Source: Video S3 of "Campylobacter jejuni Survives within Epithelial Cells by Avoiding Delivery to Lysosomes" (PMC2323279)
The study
The authors infect cultured epithelial cells and macrophages with the bacterium C. jejuni (wild-type strain 81-176). They ask how it enters, what kind of membrane compartment holds it afterwards, and whether it stays alive.

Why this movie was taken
It is part of the work on whether lipid rafts or caveolae, which are specialised membrane domains, are involved in entry. Living Cos-1 cells (monkey kidney epithelial line) were transfected to make flotillin-1-GFP (green), a marker associated with these domains. The bacteria were labelled before infection with the red membrane dye PKH26 and added at about 100 per cell. Time-lapse images were taken on an inverted fluorescence microscope, with green and red merged in one panel. No inhibitor is mentioned. The file has 35 frames; the frame interval, the time after infection and the scale are not given, and no clock or scale bar is visible in the frames seen.

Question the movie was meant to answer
Where is flotillin-1-GFP in a living cell exposed to C. jejuni, and does its distribution relative to the bacteria change over time?

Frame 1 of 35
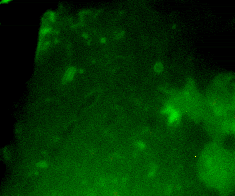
This spread Cos-1 cell is making flotillin-1-GFP. Flotillin-1 is anchored to the cytosolic face of membranes by fatty acids and a hydrophobic segment, and it oligomerises with flotillin-2. In other cells it occupies cholesterol-rich patches of the plasma membrane and cycles through endosomes and lysosome-related compartments. It marks raft-like domains and is not a caveolar coat protein. If *C. jejuni* enters through such domains, the reporter should gather where a PKH26-labelled bacterium attaches, or line the vacuole that encloses it.

At this first time point flotillin-1 is already distributed unevenly. A diffuse signal covers the thin, flat cell, probably from plasma membrane plus out-of-focus fluorescence, and it is enriched in patches along one free margin. Discrete bodies within the cell, including a round one with a brighter rim and an elongated one near that margin, are probably endosomal compartments. The rim fits protein in a limiting membrane around a lumen. The brightest irregular cluster, beside thicker, rounded material that may belong to a neighbouring cell, could be crowded vesicles or overexpressed protein.

No bacterium is clearly identifiable: PKH26 is limited to faint specks, and the single sharp point may be detector noise. These flotillin structures therefore cannot yet be attributed to infection, and the elongated body's rod-like shape alone does not make it a bacterial vacuole.

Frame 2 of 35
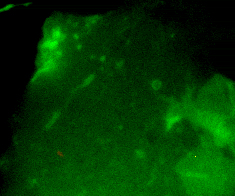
The cell is remodelling its flotillin-bearing membranes, most strongly at the free margin, where flotillin-1 is now far brighter over a broad, uneven patch ending in a pointed extension. Ruffling or folding there would stack membrane and raise the signal without new recruitment. Vesicles clustering beneath the margin is an alternative. The thicker region is active too: one of its lobes advances more than a body length of the bacterium over the thin sheet, as a spreading lamella would.

The elongated body has been replaced by two slender ones, roughly in line on either side of its earlier place and joined by a faint thread. This suggests an endosome pulled into a tubule, probably by microtubule motors, though fission or arrival of separate carriers cannot be excluded at this interval. The round compartment persists with a clearer rim and darker lumen, which supports flotillin-1 in its limiting membrane.

A short PKH26-positive object, plausibly a bacterium, now lies over the cell. It has no flotillin-1 halo and is well away from the bright margin, so these changes cannot be tied to it. The sharp point stayed fixed while cell structures shifted, confirming it as detector noise.

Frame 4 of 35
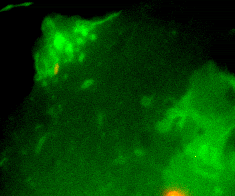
A PKH26-labelled rod, probably a *C. jejuni* cell, has become associated with the flotillin-1-rich margin. It appears within the patch by frame 3 and remains at its inner edge, moving about one and a half body lengths, roughly half of which is drift shared with the cell. Staying there suggests adhesion or enclosure rather than free swimming. Flotillin-1 lies beside it without a complete rim, so overlap in projection does not show whether it is in a vacuole. Because the patch was bright before the rod appeared there, the bacterium may have landed on a flotillin-rich region rather than recruited the protein.

The margin itself keeps remodelling: its diffuse patch resolves into bright clusters and folds, and a thin spike extends along one edge while the earlier point is lost, consistent with ruffling plus vesicle crowding. The thicker region goes on spreading over the thin sheet, and its two lobes close the gap between them. The thread between the slender bodies has vanished, which now favours fission or separate carriers over a lasting tubule. The large, blurred PKH26 source may be clumped bacteria or dye.

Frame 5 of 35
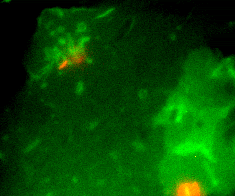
The margin has relaxed from a folded ruffle into a flatter sheet: its diffuse flotillin-1 signal falls sharply, leaving a thin bright edge and separate round or short bodies farther in, some with rims. The earlier brightness was therefore probably stacked membrane over a cluster of endosomes, although a slight focus change could also contribute.

The PKH26-labelled rod stays with this cluster but has turned and shifted about a body length inward relative to the round compartment. A pivoting attached bacterium, or movement within or with a host compartment, would explain this; motility is not required. Flotillin-1 still lies alongside it without a complete rim, and its fading across the region while the rod remains argues against steady recruitment there. A new diffuse PKH26 cloud beside the rod is probably one or more out-of-focus or moving bacteria, so its overlap with flotillin-1 does not show co-localisation.

The nearby elongated body also turns and moves independently, as a mobile endosome would. The thicker region forms a new bright band along the line where its two lobes have just met, so the band is probably overlapping or piled-up membrane at that seam. It lies far from the rod.

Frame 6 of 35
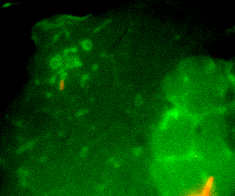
The flotillin-1-bearing compartments near the free margin have moved inward as a group, and the PKH26-labelled rod has gone with them. Most of the group travels farther than the margin or the distant round compartment, so whole-cell drift explains only part of it. Centripetal flow of the cortical actin or dynein transport along microtubules could drive this. The shared movement makes it more likely that the rod is held on or inside the cell, but does not distinguish adhesion from a vacuole.

Several compartments now show flotillin-1 rims around darker lumens, as expected of swollen endosomes or macropinosomes; sharper focus may help reveal them. The rod, turned again, lies at the end of this cluster without a rim of its own, so flotillin-1 is its neighbour rather than its visible coat.

The PKH26 cloud is gone, supporting a transient, out-of-focus source. The margin bends into a wavy fold, while the thicker region's bright band weakens and another ridge forms along its edge, indicating continued membrane folding.

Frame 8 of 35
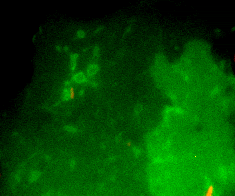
The cell keeps carrying the PKH26-labelled rod inward with its flotillin-1 compartments, but the compartments now rearrange around it. The cluster first draws into a chain with the rod at its end, then spreads into two rimmed vacuoles, a tapered body and smaller vesicles, as endosomes sorting or pulled along microtubules might. The rod swings obliquely and back, then moves about a body length deeper. Its continued place in this moving group favours internalisation or firm tethering, though neither is proven. Flotillin-1 brightens in a patch along one flank of the rod, perhaps a docked endosome, while the rimmed vacuoles enclose no PKH26.

The nearby margin loses its bright fold, consistent with ruffle collapse, while the thicker region pushes out two lobes and its ridges weaken. The large PKH26 source there now resolves as a long rod, so a bacterium or end-to-end pair is likelier than dye; its overlap with flotillin-1 mostly reflects the bright cell behind or over it.

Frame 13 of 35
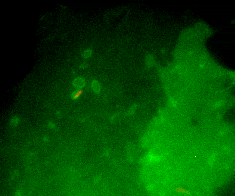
The bacterium now appears to occupy a flotillin-1-bearing vacuole of its own. The irregular flotillin-1 patch on its flank condenses into a small closed oval about as long as the PKH26-labelled rod, and the two then turn and move together. I previously read that patch as perhaps a docked endosome; a bacterial vacuole, or an endosome that fused with one, now fits better. The rod lies off-centre and the rim is uneven, so close apposition in projection remains possible.

Inward transport shows little net progress: the vacuole runs deeper, then by frame 13 comes back about one and a half body lengths to touch a larger rimmed compartment. That compartment had itself moved inward until frame 11 and then held still. This contact could precede fusion, but the two outlines stay separate and PKH26 does not spread.

The surrounding endosomes lose their bridges and pointed extensions and round up, probably as tubules detach or retract, and fewer small vesicles remain. The thicker region's two lobes become one hooked protrusion, and its spread over the thin sheet has largely stopped. The long rod there was already passing out of the field in frame 8, so its absence says nothing about how firmly it was attached.

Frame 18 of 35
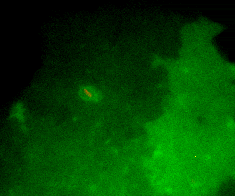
The bacterial vacuole has probably fused with the larger flotillin-1 compartment it was touching. By frame 14 the small oval is gone, the larger rim has widened by about a sixth, and the PKH26-labelled rod lies inside it, where it stays. The added width is about what the small oval's membrane would supply, although blur makes this a rough comparison. The rod then swings through several orientations and shifts from one side to the other, as an intact bacterium loose in a fluid-filled lumen would. Flagellar motility or passive tumbling could each do this, so it does not prove viability.

The neighbouring rimmed compartments then close in, touching by frame 17. In frame 18 they are no longer separate, and a single oval about a quarter wider surrounds the rod, brightest at the end where the neighbour had been. A second fusion, probably driven by endosomal tethers and SNAREs, fits best, but overlap remains possible; the smaller ones may have fused or left focus. Flotillin-1 thus seems to be delivered by incoming endosomes, without demonstrating a role in entry.

Elsewhere, a flotillin-1 patch spreads at the free margin, probably a ruffle, and the thicker region extends a side protrusion.

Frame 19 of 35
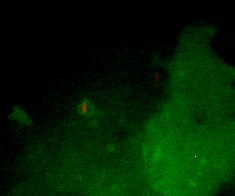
The bacterium stays enclosed while its vacuole moves about one and a half body lengths deeper into the cell. The flotillin-1 patch at the free margin shifts much less, so the vacuole is probably being transported rather than carried by whole-cell drift. The compartment has rounded from an oval into a nearly circular ring with a dark lumen, yet it is still about a fifth wider than before the neighbour reached it. Rounding up while keeping the added size, with no separate neighbour of that size left, strengthens the case that the second fusion was real. The faint flotillin-1 bodies beside it could be passing endosomes or membrane budding off. The PKH26-labelled rod lies against one side in a new orientation, as a bacterium loose in a vacuole whose limiting membrane bears flotillin-1 would.

Flotillin-1 signal drops by roughly 40% in thick and thin parts of the cell alike, hiding the thin sheet. The PKH26 rod does not dim and the rim stays sharp, so a change in recording or illumination, or bleaching during a pause, explains this better than focus or protein loss. If recording paused, this long move may have taken longer than one ordinary interval.

A second, faint rod appears beside the thicker region without a flotillin-1 rim, perhaps newly arrived and outside the cell.

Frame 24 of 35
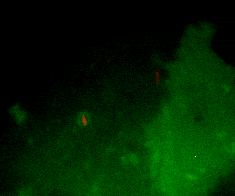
The bacterium remains enclosed in its flotillin-1-bearing vacuole, which now looks like a stable residence. The rim stays closed around the PKH26-labelled rod throughout, so flotillin-1 is retained on this membrane rather than passing over it briefly. The vacuole first jitters in place, then moves inward, mostly over the last two steps, ending about a body length deeper while the flotillin-1 patch at the margin barely shifts. Such pauses and steps fit microtubule transport, probably by dynein. The rod keeps tilting back and forth, so it still seems loose in the lumen, but the vacuole becomes about a tenth narrower and its rim fits more closely. Fluid loss, as in macrophage macropinosomes that shrink by ion and water efflux (PMC9203271), or membrane budding could do this, though a changed focal plane is possible.

A rimless PKH26 rod is seen beside the thicker region in every frame, but it jumps by up to nearly three body lengths and changes brightness. It is therefore not firmly attached here, and may not always be the same bacterium. Others pass briefly, one just outside the free margin, and the flotillin-1 patch there shows no lasting response. Proximity alone therefore does not gather flotillin-1. Deeper in the cell, other flotillin-1 bodies cluster and change shape, as mobile endosomes would.

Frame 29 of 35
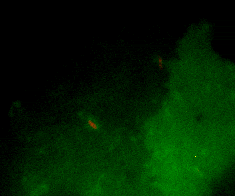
The bacterium's vacuole keeps its flotillin-1 rim while moving inward again, ending roughly a body length deeper in small, wandering steps. The thicker region barely shifts, so slow, intermittent transport inside the cell remains the best explanation. The PKH26-labelled rod changes orientation at nearly every step. The rim draws out along it in frames 27 and 29, but in frame 28 it is rounder, with open lumen on one side. The membrane is therefore probably compliant, and the lumen still has room for the rod to turn. Averaged over direction, the vacuole narrows only slightly further, so its shrinkage has slowed rather than reversed. Its rim also becomes fainter while the rest of the cell holds its brightness, as expected if some flotillin-1 membrane is leaving, although thicker cytoplasm or focus could also lower its contrast. A small flotillin-1 body lies just behind the vacuole at the end, either a passing endosome or membrane budding from it.

At the free margin, the flotillin-1 patch thins to a faint outline, probably a collapsing ruffle. The second rod moves nearly two body lengths by frame 25 to a faint flotillin-1 patch already present on the thicker region's side protrusion, then stays without gaining a rim. It has probably attached there rather than recruited the protein.

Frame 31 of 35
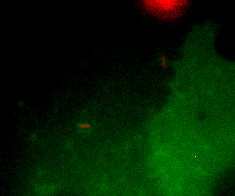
The bacterium's vacuole stops moving inward. By frame 30 it has barely moved relative to the cell, but by frame 31 it has travelled about a body length sideways, roughly along the free edge, while landmarks in the thicker region drift the opposite way. Net inward transport is therefore not strictly one-way; opposing dynein and kinesin motors, or a switch of microtubule track, could explain the change. The PKH26-labelled rod lies against one wall in frame 30, then across the vacuole, with dark lumen and a faint flotillin-1 rim beside it. The flotillin-1 compartment remains roomy and its contents mobile.

The small flotillin-1 body behind the vacuole did not follow it, which favours an independent endosome over a still-attached bud.

The second rod moves only with its surroundings and gains no rim. A large out-of-focus PKH26 source, probably clumped bacteria or dye in the medium, passes without any visible flotillin-1 response.

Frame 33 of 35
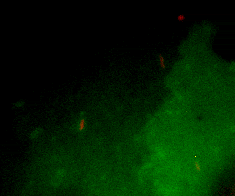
The bacterium's vacuole has paused its sideways run, ending within about half a body length of its frame 31 position while the PKH26-labelled rod inside turns through roughly a right angle, passing through an oblique position. Rotation without matching travel again fits a bacterium loose in fluid, although passive tumbling could do this as well as flagella. Flotillin-1 stays faintly around the rod, now as a close, elongated outline. The small flotillin-1 body on the vacuole's free-margin side ends close to where it was in frame 31 while the vacuole shifts beside it, so it is probably an independent, nearly stationary endosome rather than an extension of the rim.

The thicker region spreads over the thin sheet by more than its landmarks drift, consistent with lamellar protrusion, and it fills in part of the notch beside its fading side protrusion. The large PKH26 source crosses this region and is gone by frame 33 without a visible flotillin-1 response. The second rod still lacks a rim. A third, faint rod comes into view over the thicker region; the bright flotillin-1 there makes this overlap uninformative about enclosure.

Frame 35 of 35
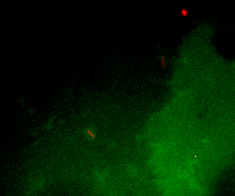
The bacterium's vacuole ends the movie by resuming inward travel. Most of the move, about a body length, comes in one step to frame 34, followed by a much smaller one. Landmarks in the thicker region barely shift, so the vacuole itself is probably being transported, perhaps by dynein after its sideways run. The PKH26-labelled rod turns crosswise, then oblique, inside a flotillin-1 rim that is wider and rounder than in frame 33. A compliant compartment with a mobile bacterium still fits best. It remains clearly smaller and fainter-rimmed than in frame 19, although the cell as a whole has kept its brightness since then, so it has probably lost fluid and some flotillin-1 membrane; focus could contribute. The small flotillin-1 body stays behind, as an independent endosome would.

The free margin's flotillin-1 patches break into thin streaks, probably small folds, while the second rod stays rimless. The third rod disappears, so it was probably loosely attached or left focus.

Overall, flotillin-1 persists around one enclosed bacterium but does not gather at others merely nearby. This shows association with its vacuole, not a requirement for entry.

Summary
The Cos-1 cell carries flotillin-1 on its surface and on endosomes. In frames 1–5 its free margin folds into a ruffle and then flattens, while rimmed, flotillin-1-bearing endosomes gather beneath. Over frames 1–8 the thicker region also spreads several bacterial lengths over the thin sheet. A PKH26-labelled rod, probably *C. jejuni*, reaches the already enriched margin by frame 3 and moves inward with the endosomes (frames 5–8) without a rim of its own. Flotillin-1 then condenses into a small oval around it (frames 10–13). By frame 14 the rod lies inside a larger rimmed compartment it had been touching, probably through fusion. A second fusion at frame 18 is also likely: the neighbour disappears, and the vacuole is about a quarter wider and still enlarged in frame 19.

The rim persists to frame 35, although the whole cell's signal drops at frame 19, probably from a recording or illumination change. After that the vacuole narrows by nearly a fifth and its rim fades by about a third while the cell's brightness holds. It moves inward in pauses and steps, with one sideways run (frames 30–31); microtubule motors probably drive this. The rod keeps turning inside. Elapsed times are unknown because no frame interval is given.

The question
The movie answers partly. Flotillin-1-GFP lies in the thin sheet, surface folds, endosomes and, eventually, the limiting membrane around one bacterium. Its distribution relative to that bacterium does change: it is alongside without a rim in frames 4–9, a close oval in frames 10–13, and a surrounding rim from frame 14 onward, clear to about frame 26 and fainter afterwards. The second rod remains rimless through frame 35. Entry itself is not resolved: single-plane images cannot show when the membrane closed, and the margin was bright before the rod appeared. Raised flotillin levels by themselves shift the protein to late endosomes (PMC7311376), so its abundance on vesicles may partly reflect overexpression. One enclosed bacterium and no perturbation cannot show that flotillin-1 or rafts are required. In other work cholesterol depletion blocks entry, yet HeLa-cell invasion is reported to be independent of caveolae (PMC3880046).

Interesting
1. Flotillin-1 may reach the bacterial vacuole by endosome fusion rather than during uptake, since a full, wider rim follows contact with rimmed compartments twice (frames 13–14 and 17–18). Confidence is moderate to good: the sizes fit added membrane, but one focal plane leaves overlap possible. Fast three-dimensional imaging with a preloaded endosomal fluid tracer, plus Rab5, Rab7 and LAMP-1 markers, would test content mixing and compartment identity.

2. The vacuole shrinks and its rim dims from frame 19 to 35, while the enclosed rod keeps turning. Shrinkage is fairly secure; loss of flotillin-1 by budding is a guess, since focus and thicker cytoplasm also lower contrast. A fluid tracer with volume imaging would test it. The rod rotates, but swimming or life is not shown; wild-type, paralysed-flagella and killed bacteria with a viability reporter would separate motility from tumbling.

3. The vacuole travels in steps, mostly inward but sideways in frames 30–31, suggesting competing dynein and kinesin or a change of track. Movement beyond cell drift is likely; the motors are a guess. Tracking it with labelled microtubules, before and after nocodazole or dynein inhibition, would test this, with actin inhibition to check cortical flow early on.

